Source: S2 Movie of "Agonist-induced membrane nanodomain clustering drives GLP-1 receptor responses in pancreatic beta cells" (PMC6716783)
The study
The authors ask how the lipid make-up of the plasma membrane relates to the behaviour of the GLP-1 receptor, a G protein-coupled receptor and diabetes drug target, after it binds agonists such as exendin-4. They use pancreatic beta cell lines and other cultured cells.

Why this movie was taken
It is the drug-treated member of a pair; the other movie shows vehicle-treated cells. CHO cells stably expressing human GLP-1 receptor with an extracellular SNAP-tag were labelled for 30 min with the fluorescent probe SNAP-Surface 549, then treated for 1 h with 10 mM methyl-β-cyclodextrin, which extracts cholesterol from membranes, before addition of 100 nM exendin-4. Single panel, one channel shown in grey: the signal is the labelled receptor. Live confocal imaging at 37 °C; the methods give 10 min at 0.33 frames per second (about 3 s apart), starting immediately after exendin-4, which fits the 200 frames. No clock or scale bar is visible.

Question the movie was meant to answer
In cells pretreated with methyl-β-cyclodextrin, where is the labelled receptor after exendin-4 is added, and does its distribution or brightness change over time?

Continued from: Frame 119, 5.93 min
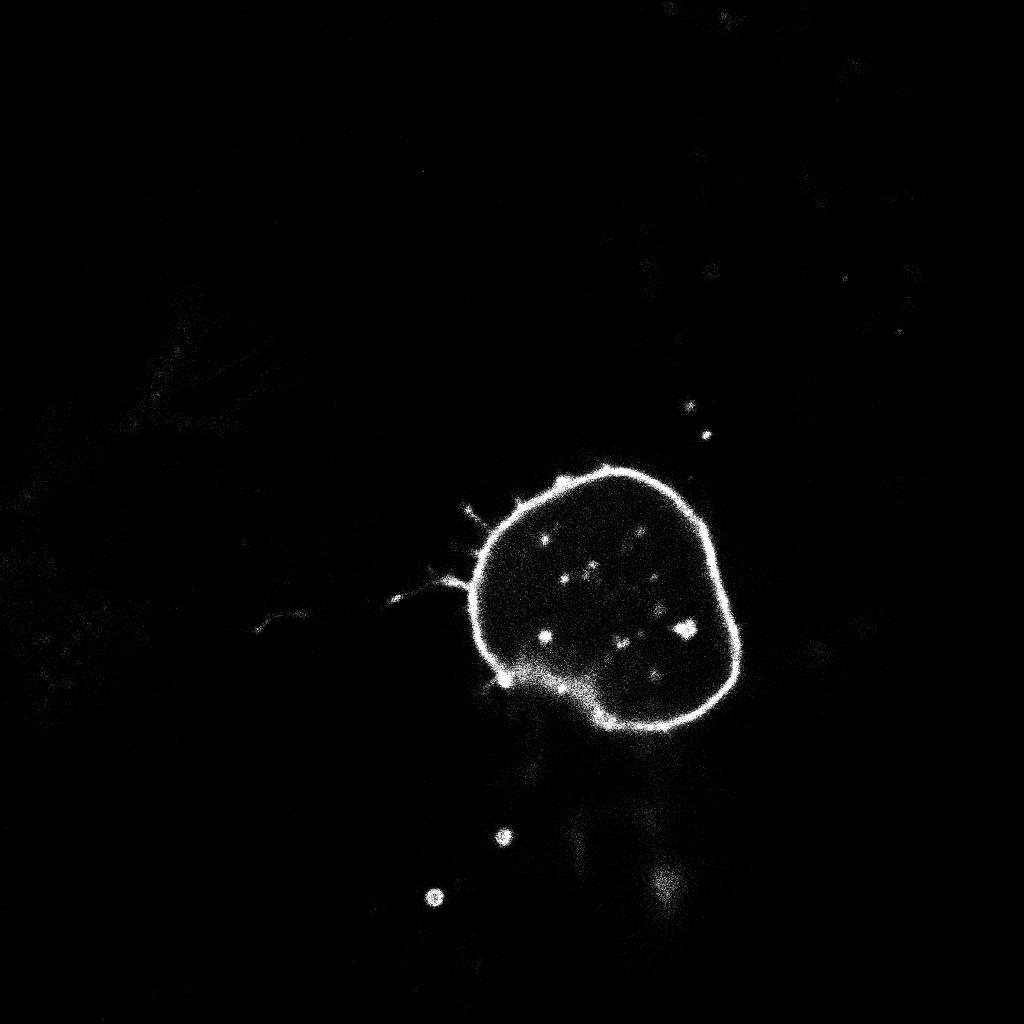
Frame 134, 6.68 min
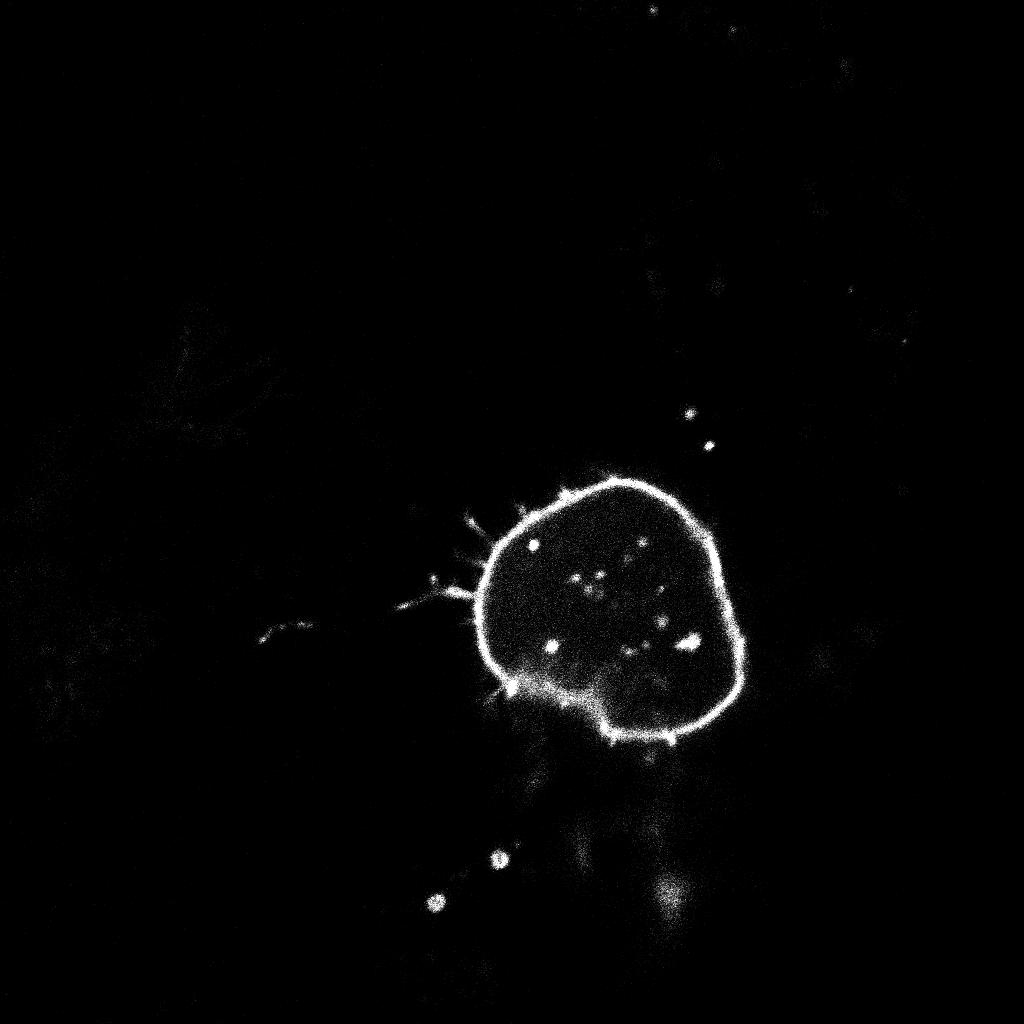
The cell still keeps most of its GLP-1 receptor in the plasma membrane almost 7 min into exendin-4, with a continuous rim and no clear build-up of internal puncta, which still fits impaired uptake after cholesterol extraction.

The vesicle beneath the upper-left membrane shows why brief contacts cannot be scored as endocytosis. It brightens by 6.33 min, probably as it centres in the section, and edges outward until it touches the rim at 6.53 min. By 6.68 min it, or a similar vesicle, lies clearly inside again and is still bright. This argues against complete fusion and suggests an existing endosome moving back and forth, perhaps on the cytoskeleton. The vesicle beneath the lower-left membrane stays put, so mobility differs between vesicles.

The cluster near the straight side spreads into an elongated, lobed group, then draws in again, as expected of tethered endosomes. Small nubs become clearer along the lower rim, but they point outward, so they are probably short projections or folds rather than endocytic pits.

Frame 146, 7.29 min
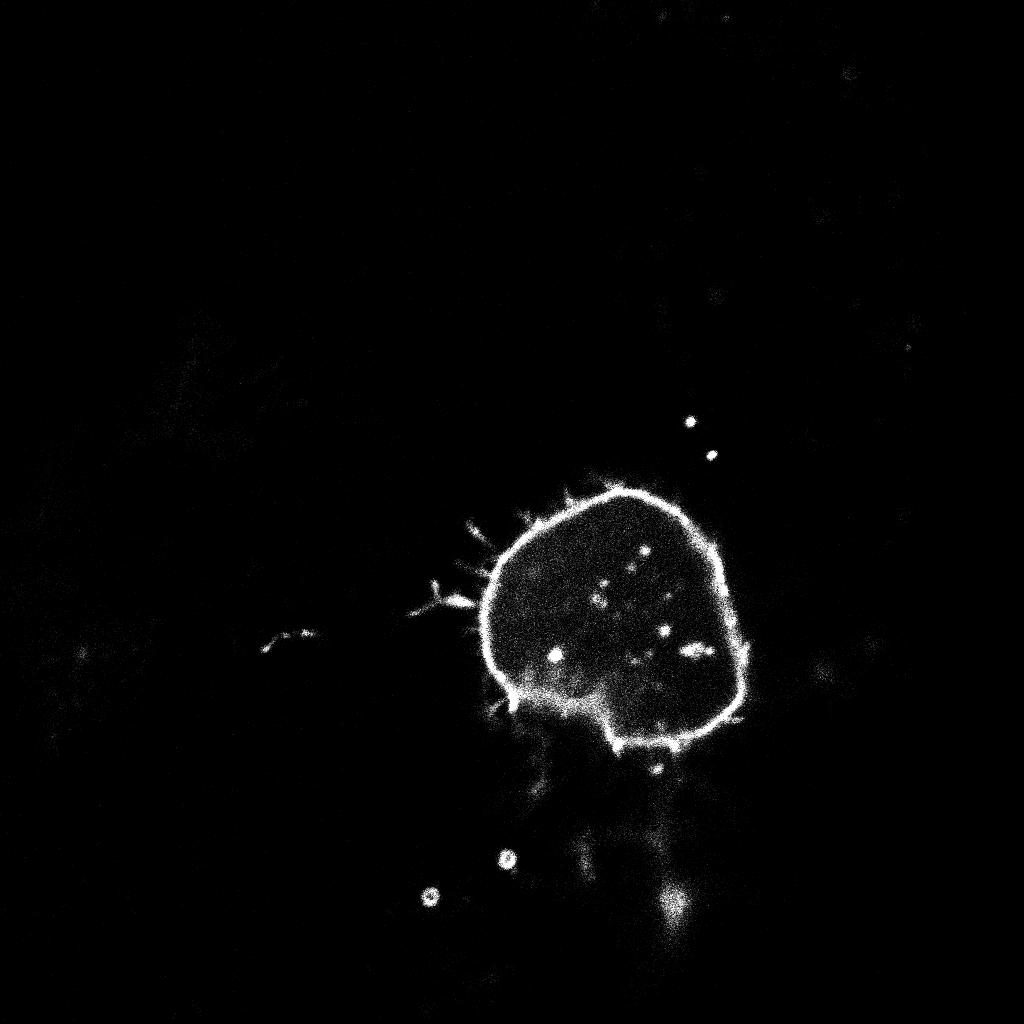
The cell still keeps most of its GLP-1 receptor in the plasma membrane after more than 7 min of exendin-4. More internal puncta are visible than a minute ago, but diffuse signal rises across the interior with them, so this need not be uptake.

The bright vesicle beneath the upper-left membrane dims at 6.73 min, brightens again slightly deeper at 6.83 min, and is essentially gone 3 s later. Because it is lost away from the rim, it probably left the section rather than fused; a faint spot at 7.09 min does not last. One central punctum is also lost, while the one above the cluster brightens. A small spot becomes distinct just inside the lower rim from about 6.9 min, without visible budding. From about 7.09 min the cluster extends a lobe toward the straight side, the way loosely tethered endosomes would separate, without visibly joining the rim.

The straight side becomes more ragged, faint streaks spread inward from the lower patch, and short projections sharpen. Together with clearer rings in the outside vesicles, this suggests a focus shift onto more folded, obliquely cut membrane, which would also bring more vesicles into view, rather than receptor clustering or uptake.

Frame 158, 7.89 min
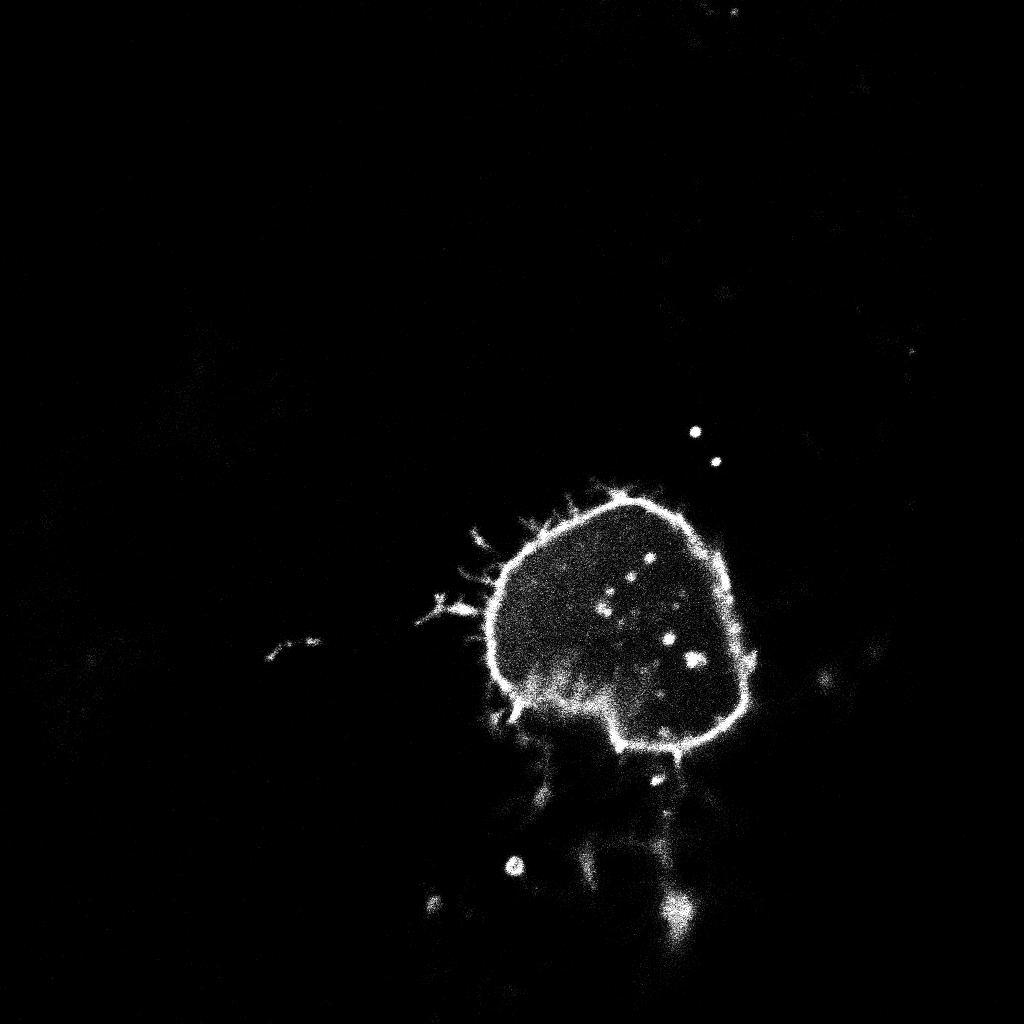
The cell still holds most of its GLP-1 receptor in a continuous plasma-membrane rim nearly 8 min into exendin-4. More internal puncta are visible, but they rise together with interior haze, so impaired uptake still fits.

The long-stationary vesicle beneath the lower-left membrane vanishes between 7.39 and 7.44 min, so any anchoring was not permanent. In that same 3 s a similarly bright vesicle appears beneath the upper-left membrane, clear of the rim; it touches the rim from 7.49 to 7.64 min and is gone by 7.69 min. One endosome would have crossed about a third of the cell in 3 s, fast for motor transport, so separate vesicles crossing the section are equally possible. Movement outward to the rim would suit recycling by fusion, yet no receptor is seen spreading into the membrane. From about 7.74 min a small bump sits on the inner face of the lower rim toward the straight side, beside a short outward projection; it could be a vesicle, a fold or an early pit.

The cluster becomes compact again, suggesting tethered endosomes. Inward streaks from the lower patch strengthen and fibres below the cell sharpen. The section is probably nearing a sloping, folded cell surface, perhaps the attached side, so the extra puncta need not be new.

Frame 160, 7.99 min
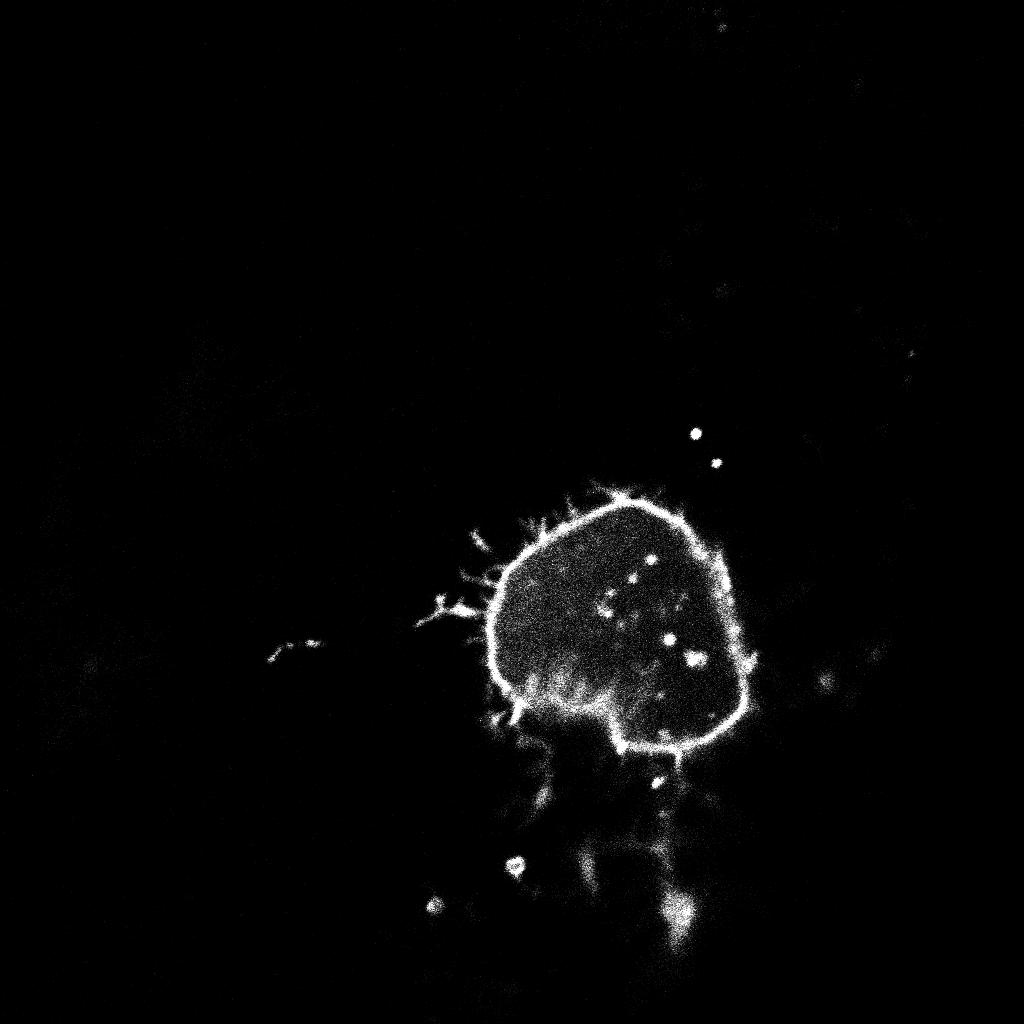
The cell shows no visible net movement of most of its GLP-1 receptor over these 6 s. The rim stays continuous, and the main central puncta and the lobed cluster hold their places. So most of the receptor in this section is still at the surface at 8 min, consistent with hindered uptake after cholesterol extraction.

The one change is the closest the cell has come to showing uptake. The small bump on the inner face of the lower rim, near the base of the straight side, is replaced at 7.94 min by a faint spot just inside the membrane, which stays there at 7.99 min. A vesicle may have pinched off, carrying a little receptor inward. But the bump and spot cannot be proved to be the same object, and an older vesicle that docked briefly and moved off, as others have near the upper-left membrane, would look the same. The steady positions of the brighter vesicles suggest that they are tethered or confined at this moment.

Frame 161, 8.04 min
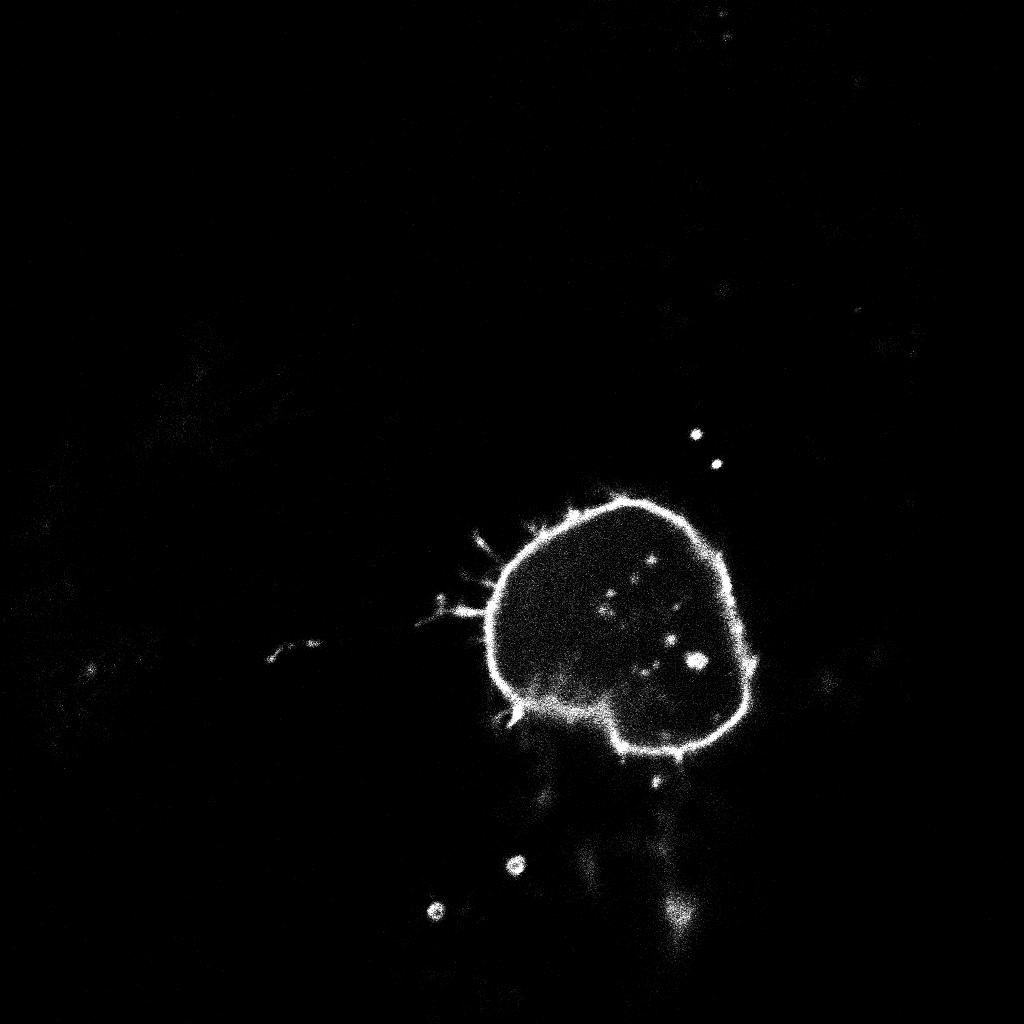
The cell keeps its GLP-1 receptor in a continuous surface rim, and the abrupt change within these 3 s is probably a step in focus rather than trafficking. The diffuse interior signal halves, the streaks rising from the lower patch shorten, several central puncta dim, and the fibres below the cell fade, all together. The number of clear puncta also drops by nearly half. Receptor leaving so many separate structures at once is implausible. The section has probably moved away from the sloping, attached side, which supports the earlier view that the streaks and haze came from obliquely cut membrane and not from receptor entering the cytoplasm, and that many of the added puncta were existing vesicles brought into view.

Two or three small spots become clear again below the central punctum beside the cluster, well away from the rim, where similar spots lay before, so they are more likely existing vesicles than fresh uptake. The cluster looks rounder and more compact, though its lobes may simply be cut at another level. The faint spot that had just separated from the lower rim dims with the rest and does not move clearly inward, so it still gives no firm evidence of endocytosis.

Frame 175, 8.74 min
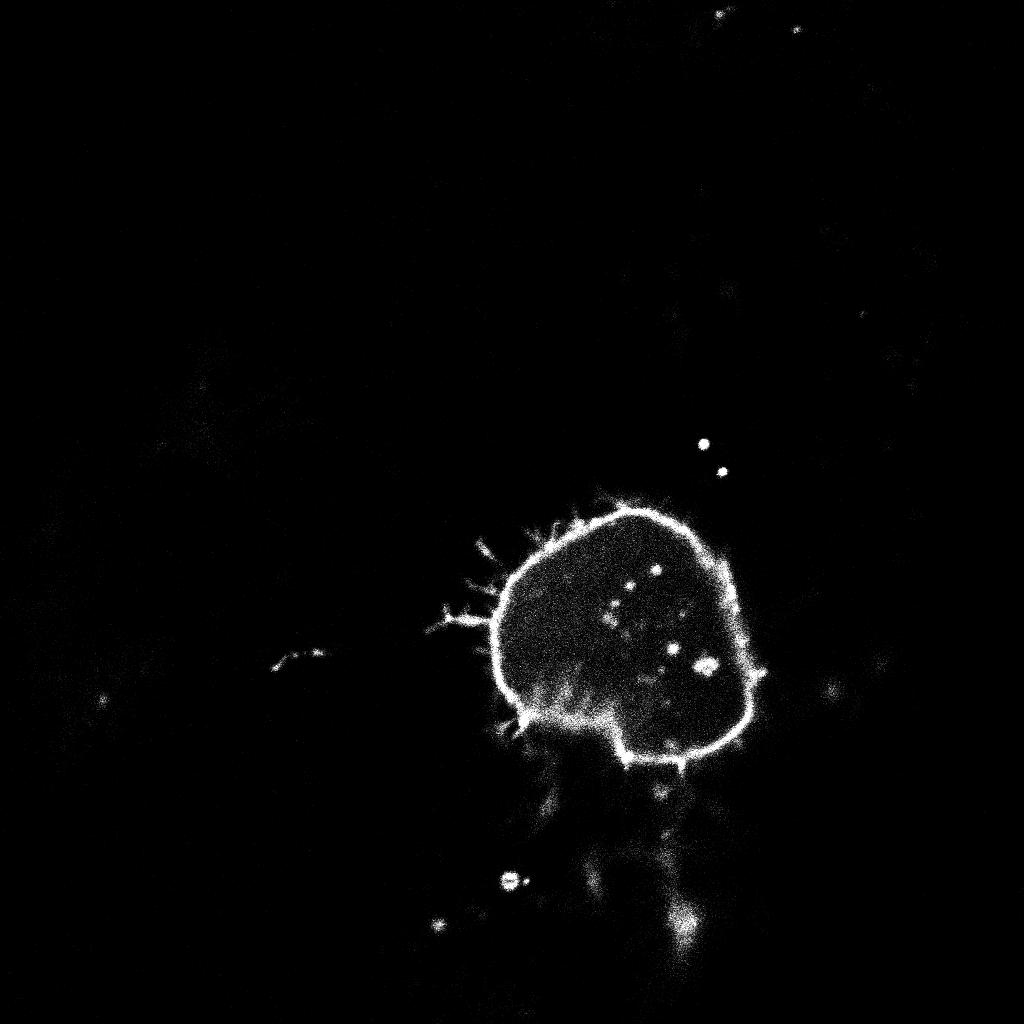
The cell still holds most of its GLP-1 receptor in a continuous plasma-membrane rim after 8.7 min of exendin-4, so impaired uptake after cholesterol extraction remains the best fit. Existing vesicles are largely confined: the central puncta sharpen but keep nearly the same arrangement. The faint spot that left the lower rim near the straight side is gone by 8.09 min, just after the focus step, so its fate cannot be told. Another spot, against the inner face of the lower rim farther from the straight side, has been there for nearly 2 min. It may be a docked vesicle, a fold beside the neighbouring projection, or a pit that fails to pinch off, but it is not an endosome travelling inward.

The interior haze and the streaks from the lower patch return gradually as the central puncta brighten, and the straight side broadens. This reversal supports a shifting section through sloping, folded membrane rather than receptor entering the cytoplasm. The small spots below the central punctum blur, while the cluster elongates and shows lobes again, as tethered endosomes would.

Outside, one ring-shaped vesicle shows a side nub, then a separate small dot by 8.74 min. The vesicle may have shed a fragment, but a small particle that was loosely attached or drifting past is equally possible.

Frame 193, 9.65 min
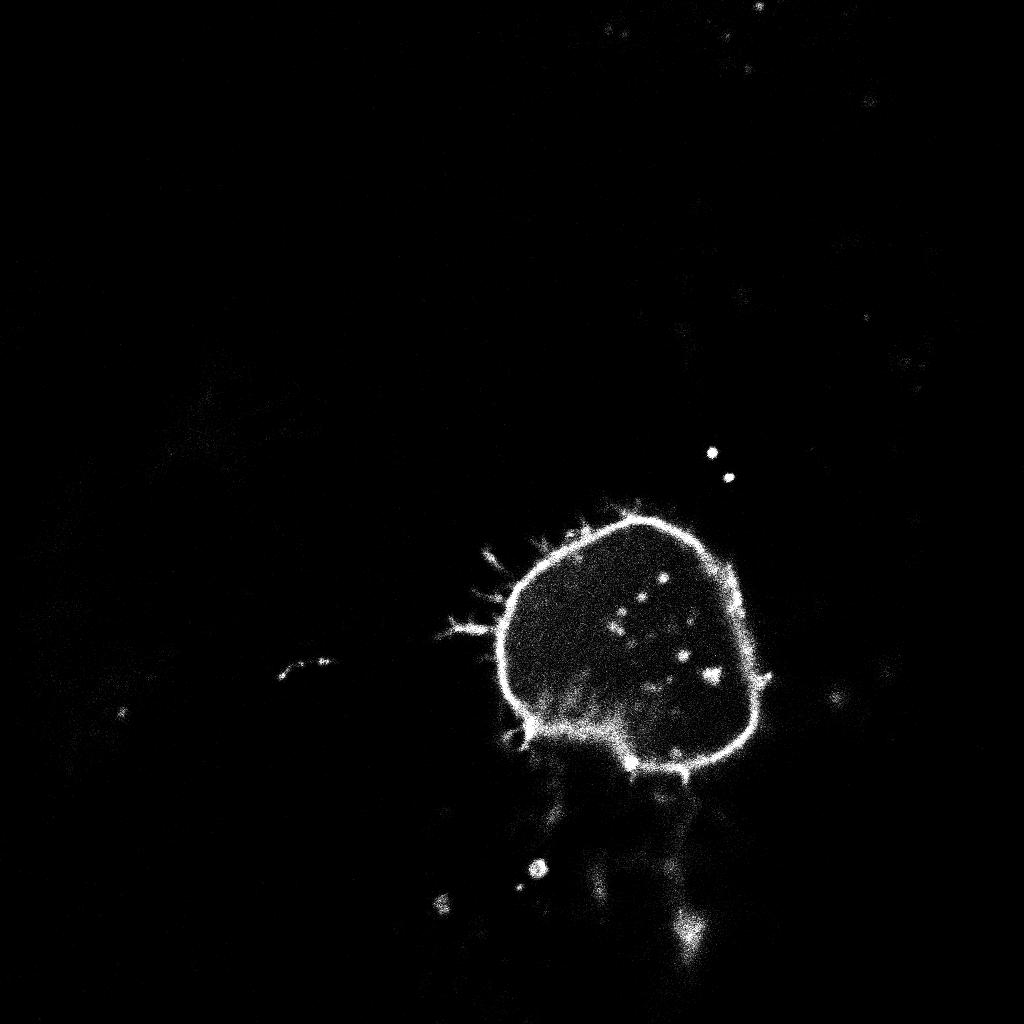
The cell still holds most of its GLP-1 receptor at the plasma membrane after more than 9.5 min of exendin-4, with a continuous rim and no more internal puncta than at about 7.5 min. Near the end of the recording, this remains most consistent with cholesterol loss hindering uptake, although the near-saturated rim could hide a modest loss.

A bright vesicle appears beneath the upper-left membrane at 9.05 min, lies slightly deeper until 9.30 min and dims by 9.35 min. At 9.45 min only a faint spot is left, close to the rim. It is already separate from the rim when first seen, so it is probably another existing endosome crossing the section; the late spot could be its return to the membrane or a different vesicle. The central puncta, by contrast, hold their arrangement, and the spot against the inner face of the lower rim has stayed put for more than 2.5 min.

The step beside the lower patch softens into a slope, probably as folded membrane relaxes or is cut differently. Outside, the small dot swings around the ring-shaped vesicle before moving slightly away, which favours a loosely tethered particle or fragment over one merely drifting past.

